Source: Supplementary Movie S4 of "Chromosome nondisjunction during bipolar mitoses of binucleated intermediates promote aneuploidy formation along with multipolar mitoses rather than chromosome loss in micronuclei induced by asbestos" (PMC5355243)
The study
The authors expose two immortalised human lines, HBEC (bronchial epithelial) and MeT5A (mesothelial), to chrysotile asbestos. They follow divisions by long-term live imaging, then use FISH for chromosomes 8 and 12 to ask how abnormal chromosome numbers arise.

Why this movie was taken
It is one of a set of example HBEC divisions. The cells stably express H2B-GFP (green, chromatin and nuclei), overlaid on DIC (grey). Chrysotile was added at 2 µg/cm² just before imaging and not washed out; treatment is not stated for this file specifically. HBEC cells were imaged every 10 min with a ×20 objective for up to 48 h; the file seems to repeat frames, so file frames are not evenly 10 min apart. Single panel, no scale given. Small red marks late in the file may be annotation; in the related figure red arrows point to asbestos, but this is unsure here.

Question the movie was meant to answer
How does the followed cell divide, and how many cells and nuclei are there afterwards?

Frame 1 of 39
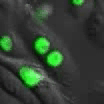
These human bronchial epithelial cells carry H2B-GFP in their nucleosomes, so the signal reports where chromatin is and how tightly it is packed, while DIC gives faint cell outlines. Normally a cell with one nucleus copies its DNA and centrosomes, condenses its chromosomes, separates them on a bipolar spindle, and is cut in two by an actomyosin ring and abscission. In other work, long asbestos fibres caught at the cleavage site can block that cut, leaving both daughter nuclei in one cell. Such a cell is tetraploid overall and would bring extra centrosomes to its next mitosis, which could then be bipolar or multipolar. The movie tests how the followed cell divides and how its chromatin is partitioned.

All the clearly focused nuclei are now in interphase: their chromatin is smooth-edged and diffuse, with no metaphase plate or separating chromosome sets. The two central nuclei are round, similar in size and nearly touching, and I see no membrane between them within what looks like one broad, flat cytoplasm. They probably share a binucleate cell, though two closely apposed sister cells remain possible at this contrast. A joint entry into mitosis on one spindle would favour the first reading. No fibre can be identified with confidence.

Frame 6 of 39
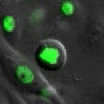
The followed cell has entered mitosis, and both of its nuclei have gone in together. The two nuclei first moved into contact, still separated by a notch and with brighter H2B-GFP. They were then replaced by one dense, angular chromatin mass inside a single rounded cell. This strongly supports the binucleate reading over two apposed sisters. In a shared cytoplasm, cyclin B–CDK1 can drive both nuclei to condense and lose their envelopes in near synchrony, so that one spindle apparatus can capture both chromosome sets. CDK1 also loosens adhesions and stiffens the actomyosin cortex, which explains the change from a flat cell to a steep-edged sphere, while neighbours stay in interphase.

The mass is not a clean plate, so the cell is probably in prometaphase. If it arose by failed cytokinesis, it could hold four centrosomes. The angular outline would fit several poles pulling, but also incomplete congression or a tilted plate; spindle poles are unlabelled, so anaphase must decide.

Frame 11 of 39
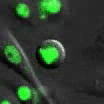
The followed cell is still in mitosis: it stays rounded and its chromosomes remain one undivided, compact mass, with no anaphase separation and no furrow. The mass has changed from an irregular block to a three-cornered wedge, and its corners shift between images, so the spindle is probably still moving the chromosomes. This is the third successive image of the rounded cell, about as long as ordinary bipolar divisions of this line stay rounded in the companion movies, so a delay is not yet shown. What is unusual is the lack of a plate, which those cells form within one or two images. If attachments remain incomplete, unattached kinetochores would keep APC/C off and so preserve cyclin B and securin; a doubled chromosome set and extra centrosomes would give more attachments to correct.

Three corners are what plates meeting between three or more poles could produce, so this modestly strengthens the multipolar reading, though a tilted or uncongressed bipolar plate remains possible. Meanwhile interphase neighbours keep migrating, and the adjacent one narrows into a spindle shape as it moves past, while the rounded cell stays put.

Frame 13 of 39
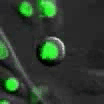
The followed cell is still in mitosis before anaphase: it remains a smooth sphere holding one undivided chromatin mass, and its cortex shows no furrow or elongation. This is the fourth successive image of the rounded cell, one more than the ordinary bipolar divisions of this line in the companion movies, so mitosis is starting to run long. The chromosomes have been rearranged or turned, because the wedge has become a blunter dome whose broad, flat side now faces roughly where the point was. Spindle rotation, or chromosomes still being shuttled between poles, could each do this. The mass still has not resolved into a thin plate, which fits a checkpoint delay while kinetochore attachments are corrected.

The loss of the clear three-cornered outline gives the multipolar hint less weight: a bipolar plate seen at a changing tilt would also fit, and the saturated H2B-GFP signal would hide any gaps between separate plates. The elongated interphase neighbour keeps migrating away, carrying its nucleus with it, while the rounded mitotic cell, with its adhesions probably reduced, hardly moves.

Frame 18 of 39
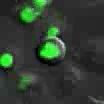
The followed cell is still in mitosis before anaphase, and its spindle is reshaping the chromosomes without separating them. Its chromatin stays in one mass, but the blunt dome has sharpened and then spread into a broad, low triangle with three corners, inside a cell that remains round and unfurrowed. The return of this shape restores some weight to the multipolar reading: plates meeting between three or more poles would hold chromosomes in such arms. A tilted bipolar plate with chromosomes still off the equator is not excluded. The persistent undivided mass still fits checkpoint delay, with sister chromatids held together.

A small, bright nucleus has moved up against the mitotic cell. It was clearly separate beyond the cell's edge before making contact, so it probably belongs to a migrating neighbour rather than being chromatin expelled from this cell, and should not be counted among its products. The elongated neighbour's long process has left the area, so interphase cells remain motile around the stationary mitotic one.

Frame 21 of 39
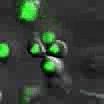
The followed cell has left its long mitosis and divided three ways. Its single chromatin mass is now three smaller, compact masses, each in its own rounded lobe, and the clefts between lobes meet near the old cell centre. This settles the question left open by the three-cornered mass: the spindle was multipolar, not a tilted bipolar plate. Separase presumably cut cohesin once the checkpoint was satisfied, and RhoA-driven furrows then formed between each pair of poles. Anaphase itself is not shown here.

The shares look unequal: the lower mass carries about 44% of the three masses' H2B-GFP signal and the other two about 26% and 30%. That fits three-way segregation and probable aneuploidy, but focus differences limit it and H2B-GFP cannot count chromosomes. The fourth, smoother and slightly dimmer nucleus has no rounded lobe around it and is probably the neighbour that had already touched the mitotic cell, so I count three products, though an overlapping fourth cannot be fully excluded. A binucleate parent could bring four centrosomes, and two sharing a pole would give three. Deep furrows do not prove abscission; lobes may still fuse back.

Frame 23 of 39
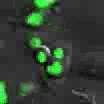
The three division products are leaving mitosis, but not in step. The right and lower products have lost the bright DIC borders that marked their rounded lobes, so they are probably readhering and flattening as CDK1 activity falls. The left product lags: it keeps a steep, sharp edge, and its nucleus is still a clear gap away from the other two. The right and lower chromatin masses now touch, but contact and faded borders do not show that their furrow has failed. In a normal bipolar division of this line in a companion movie, the daughters lose the same bright borders while spreading and then move apart. Regression of one or more furrows remains possible, because chrysotile-treated human cells in other work have made three cells from a multipolar telophase, two of which then fused (PMC4891019).

The lower mass is notched and holds about half of the three masses' H2B-GFP signal, perhaps reflecting unequal chromosome shares; the notch may reflect an irregularly reforming nucleus. The dimmer fourth nucleus has shifted past the left product, independently of the other three, which supports its being a migrating neighbour's, although close crowding makes its identity less than certain.

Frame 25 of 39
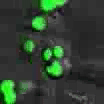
The left product is now probably rejoining the right one. Its steep edge has disappeared, and the two nuclei have closed from about one and a half nuclear diameters apart to less than one, so their chromatin signals now meet. If the furrow between these lobes regressed, their cytoplasms would merge and microtubules with dynein would probably draw the nuclei together. Two separate daughters flattening against each other could look the same, because no membrane is resolved, so the cell count stays open. The lower product is not being drawn in with them: its nucleus is no closer to either partner, and the dip in chromatin signal between it and the right nucleus has deepened. The furrow around the lower product may therefore be holding.

The left chromatin is less bright and mottled, which fits decondensation, while the lower mass remains larger and notched, still with about half of the three nuclei's H2B-GFP signal.

The dimmer fourth nucleus has moved away from the cluster, supporting a neighbour's identity. Its path passes close to the left product, so a swap between the two, or a fourth product, cannot be fully excluded.

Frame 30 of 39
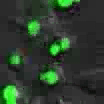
The division products are sorting into two groups, as the closing of the left and right nuclei suggested. The lower nucleus steadily withdraws from the other two, and its distance from them grows by about two thirds or more, while the upper pair shifts away together and stays in contact at a constant spacing. This fits a working furrow between the lower product and the pair, with the daughters now crawling apart. The pair probably shares one cytoplasm after its own furrow regressed, giving a binucleate daughter. Two sister cells pressed together remain possible because no membrane is resolved. All three nuclei spreading within one flat cell is now less likely, because the gap keeps growing.

The lower nucleus now has a large body with a smaller, dimmer lobe. The envelope may have reformed around scattered chromosome groups, as is known after multipolar anaphase, although a second overlapping nucleus could look alike.

The fourth nucleus keeps moving away independently, as a neighbour's would, but the earlier crowding still leaves its origin uncertain.

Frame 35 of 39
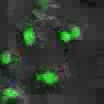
The division products are now behaving as two units, which strengthens the case for two daughter cells, one with two nuclei and one with a single lobed nucleus. The paired nuclei travel more than a nuclear diameter away from the lower one, keeping nearly constant spacing as their axis turns slightly. Such joint travel is expected if microtubules and motors hold both nuclei around a shared centre in one migrating cytoplasm; two adherent sisters could also move together, and no membrane is resolved between them.

The lower nucleus barely moves, so the widening gap comes mainly from the pair's migration. This favours completed separation between the groups, although a thin bridge could escape detection. Its dimmer lobe persists and extends a little further from the main body, making chance overlap with a passing cell less likely. It probably reflects a misshapen nucleus reformed after multipolar segregation, or a second small nucleus in the same cell.

The presumed neighbour's nucleus continues away in a different direction, independently of both groups.

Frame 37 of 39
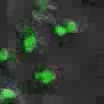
The two daughter units keep separating, with no sign of re-fusion or a new division, which supports one cell with two nuclei and one with a single lobed nucleus. The paired nuclei migrate together by about half a nuclear diameter or more, keeping the same spacing. The lower nucleus shifts less than half as far in roughly the same direction, as does the presumed neighbour's nucleus, so a little of this may be stage drift; the gap still stays wide or grows slightly. Another interphase nucleus moves nearly opposite to the pair, so the pair's joint travel is not drift alone. Centrosome-anchored microtubules probably hold its nuclei together, though two adherent sisters remain possible without a visible membrane.

The lower nucleus still carries its side lobe, so the lobe is probably part of that cell: either a stable deformation of the reformed envelope or a small second nucleus. Its H2B-GFP signal still about equals that of the pair together, as just after division. If the pair does share a cytoplasm, three-way segregation has yielded two cells, one again binucleate like the probable parent, but their chromosome content remains unknown.

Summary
The followed cell probably began with two nuclei in one cytoplasm (frame 1). By frame 6 both had entered mitosis together and formed one chromatin mass in a rounded cell, as expected if both nuclei share cyclin B–CDK1. The file holds sixteen distinct images, each repeated two or three times. The cell stays rounded and undivided in six of them (frames 6–18), against three in each of two bipolar divisions of mononucleate cells and four in a tripolar division in the companion movies, where neighbours move at comparable rates per image. That supports a mitotic delay, roughly an hour in mitosis if images are 10 min apart, and fits checkpoint signalling while many kinetochore attachments were corrected.

By frame 21 the cell had three lobes, each with its own chromatin, so the division was tripolar; centrosome excess is the likely cause, but poles were unlabelled. The products flattened out of step. Between frames 23 and 25 the left nucleus closed on the right one, while the lower one was not drawn in. From then on the pair kept a spacing of about one nuclear diameter and travelled together, while the lower, lobed nucleus separated from it. One furrow therefore probably regressed while separation from the third product held.

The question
The movie shows clearly that the cell divides three ways after an undivided mitosis (frames 6–21, best in frame 21). The most likely outcome is two cells with three main nuclei: one binucleate cell and one with a single lobed nucleus (frames 25–37). This matches the authors' caption for the movie that file order and the content of the companion movies point to, Movie S4: an incomplete multipolar mitosis generating a binucleated HBEC cell. It also matches earlier work in which chrysotile-treated cells divided in three and two products fused (PMC4891019). From the frames alone the cell count rests on the pair's contact and joint movement, because no membrane is resolved; three separate cells remain possible. The lobe could be a second small nucleus, making four. Crowding by a fourth nucleus near frames 21–25 leaves product identity slightly uncertain. No fibre was identified with confidence, so this movie cannot show that asbestos caused the outcome.

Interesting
1. The pair apparently regained a binucleate state after tripolar division. Incomplete cytokinesis could let binucleate cells perpetuate themselves while reshuffling chromosomes. In a companion movie of a tripolar division the three products spread as visibly separate bodies, so regression is not inevitable. Moderately sure; a membrane marker, with anillin or midbody labelling, would show whether the furrow regressed, and tracking the pair would show whether both nuclei next enter mitosis together.

2. The separated product kept a side lobe from frame 30 to frame 37, and its chromatin mass was already notched by frame 23. It may reflect lagging chromosomes or an envelope reformed around scattered groups. I am fairly sure the lobe persists, but unsure of its origin; lamin B1 staining, z-stacks and FISH on the same cell could separate these from a second nucleus.

3. The lower product held about 44–51% of the three products' H2B-GFP signal in every image from frame 21 to frame 37, close to the other two combined. That persistence makes unequal chromosome shares more likely than a passing focus or shape effect. Moderately sure of the unequal signal, less of the chromosome number, because the display is compressed and partly saturated; unsaturated integrated H2B-GFP and same-cell FISH would test it.

